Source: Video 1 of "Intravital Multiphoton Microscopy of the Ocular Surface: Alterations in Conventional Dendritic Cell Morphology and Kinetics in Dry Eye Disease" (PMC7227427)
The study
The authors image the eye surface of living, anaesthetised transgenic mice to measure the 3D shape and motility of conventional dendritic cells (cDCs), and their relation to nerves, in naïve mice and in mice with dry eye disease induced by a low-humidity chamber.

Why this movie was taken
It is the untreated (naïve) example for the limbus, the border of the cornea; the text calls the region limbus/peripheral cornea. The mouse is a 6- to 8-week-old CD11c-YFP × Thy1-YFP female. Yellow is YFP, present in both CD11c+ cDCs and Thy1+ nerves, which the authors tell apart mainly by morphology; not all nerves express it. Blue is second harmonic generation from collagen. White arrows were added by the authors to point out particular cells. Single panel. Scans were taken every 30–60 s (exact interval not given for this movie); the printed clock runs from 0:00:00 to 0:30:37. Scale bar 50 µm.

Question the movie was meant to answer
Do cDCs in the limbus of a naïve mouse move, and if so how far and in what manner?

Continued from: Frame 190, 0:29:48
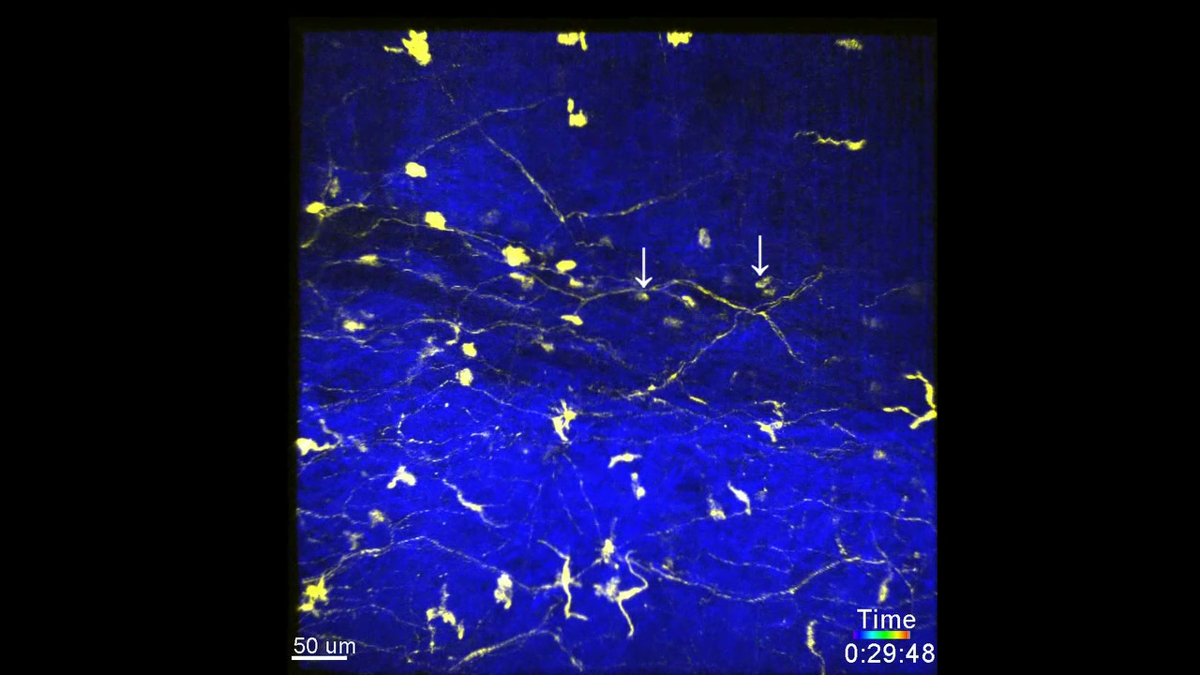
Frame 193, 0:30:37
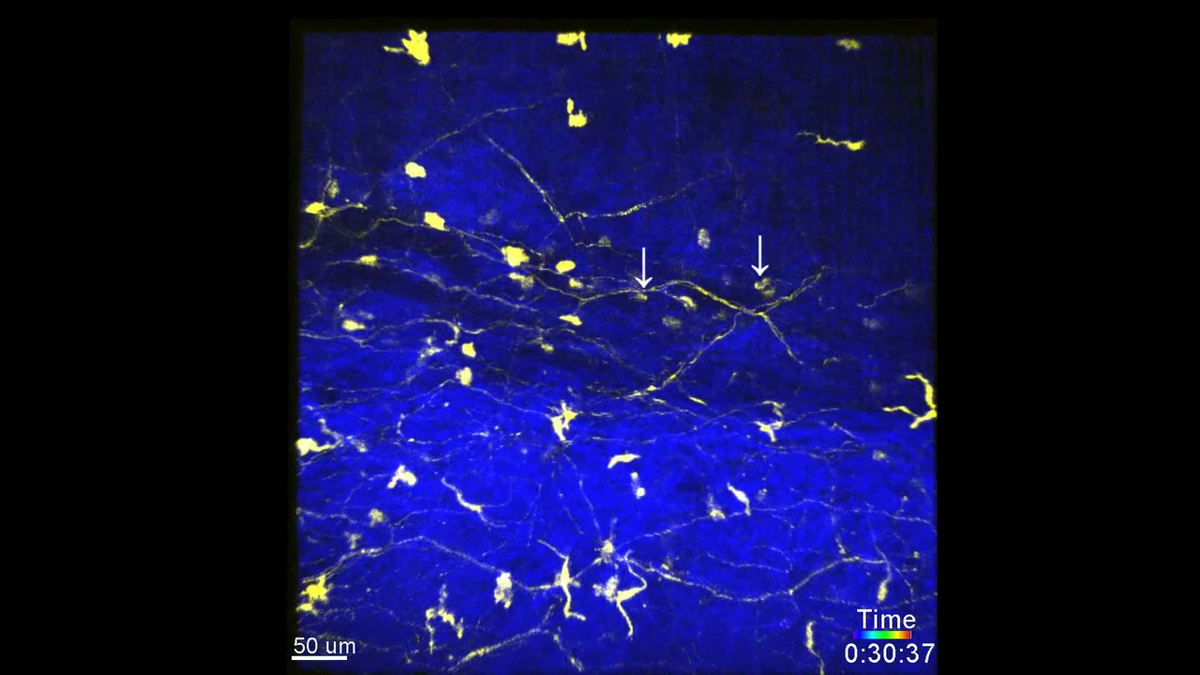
The limbal dendritic cells stay in place during these last 49 seconds, which at about 1 µm per minute is too short to reveal crawling. The arrowed cell nearest the cluster remains faint and shifts perhaps 2 µm farther toward it. The farthest holds within 1-2 µm, most of its signal now in the lobe on its former rear side, and the larger cells keep their places. Some fine axons dim without retracting, which probably reflects a slight change in depth.

Over the half hour, the naïve limbus shows a largely sessile population with a few slow movers. The cell nearest the cluster ranges over about 20 µm and ends some 8 µm past its start; the farthest travels about 20 µm, then comes partly back, for a net shift near 15 µm; and an unarrowed compact cell in the cluster creeps about 12 µm the opposite way. Several branched or elongated cells keep their bodies still while processes shorten or, in one, form a link. Low-level actomyosin remodelling probably produces these changes, a pattern compatible with local surveillance. None of the cells that could be followed leaves the area, and there is no coordinated mobilisation. The arrowed cells were chosen by the authors, however, and movement in depth is hidden, so the cells that faded cannot be classed as stationary or departed.

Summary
The naïve limbus holds resident CD11c-YFP dendritic cells among Thy1-YFP axons in collagen, probably sampling antigen locally. Most cell bodies stayed in place for 30 minutes, but shapes changed. One isolated cell lost a side lobe within about half a minute (between 1:23 and 1:56). The arrowed cell nearest the cluster slid about 5 µm toward it by 6:21, crawled about 20 µm away until 25:39, then came back about 8 µm. The farthest arrowed cell moved toward and alongside its unarrowed neighbour, about 20 µm in all by 26:45, then pushed out a lobe on its former rear side and returned about 8 µm. The middle cell faded to a very faint spot and could not be scored. An unarrowed compact cell in the cluster crept about 12 µm the opposite way. A branched cell shortened two long arms by roughly 20 µm, an elongated cell drew in its tail, and one large cell became linked by a thin process to a nearby spot. Many axons dimmed in place along with collagen, favouring a change in depth or light over nerve loss. Actomyosin remodelling probably drove the movements, but nothing in the movie reports it.

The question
Yes, some naïve limbal dendritic cells move, but slowly and locally, while most stay sessile. Relative to the fibres beside it, the cell nearest the cluster ranged over about 20 µm and finished some 8 µm from its start (6:21, 25:39, 30:37). The farthest shifted about 20 µm one way and ended about 15 µm from its start (10:12, 26:46, 30:37). Active legs averaged about 1 µm per minute, and both cells turned back. Of 21 mostly unarrowed cells bright enough to follow from 8:33, all but one ended within about 6 µm of where they began. This fits the sessile, sampling behaviour reported for naïve dendritic cells of the mouse lacrimal gland (PMC7434984). Selected cells, fading, hidden depth and a single mouse prevent a firm population estimate, and dry eye is not tested here.

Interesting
1. The clearest body movements come from compact cells in the nerve-rich band, whereas branched cells keep their bodies still. In healthy human cornea, dendritic cells without visible dendrites also move at about 1 µm per minute, while those with dendrites are nearly static (PMC9101330). Shape may mark different states or subsets, including CD11c+ macrophages. Confidence is moderate for the pattern, low for the cause. Test: three-dimensional tracking of all cells, then staining the same tissue for cDC and macrophage markers.

2. Both crawling arrowed cells turn back after 26:00, one of them beside a fine fibre. Axons or aligned collagen might confine or guide them, or this may be an undirected search with occasional swaps of front and rear. Confidence is moderate for the reversals, low for guidance. Test: separate nerve and cell reporters, comparing track direction with fibres before and after local denervation.

3. Several stationary cells lose processes: a lobe in about half a minute, long arms at about 0.7 µm per minute, a tail over about ten minutes. This could be normal sampling, a response to handling or illumination, or slanting processes leaving the imaged depth. Collagen hardly dims around the branched cell, and one large cell gains a process link, which favours real remodelling. Confidence is moderate for the shape changes, low for their cause. Test: deeper volumes to exclude clipping, longer imaging after a rest period, and varied laser power.

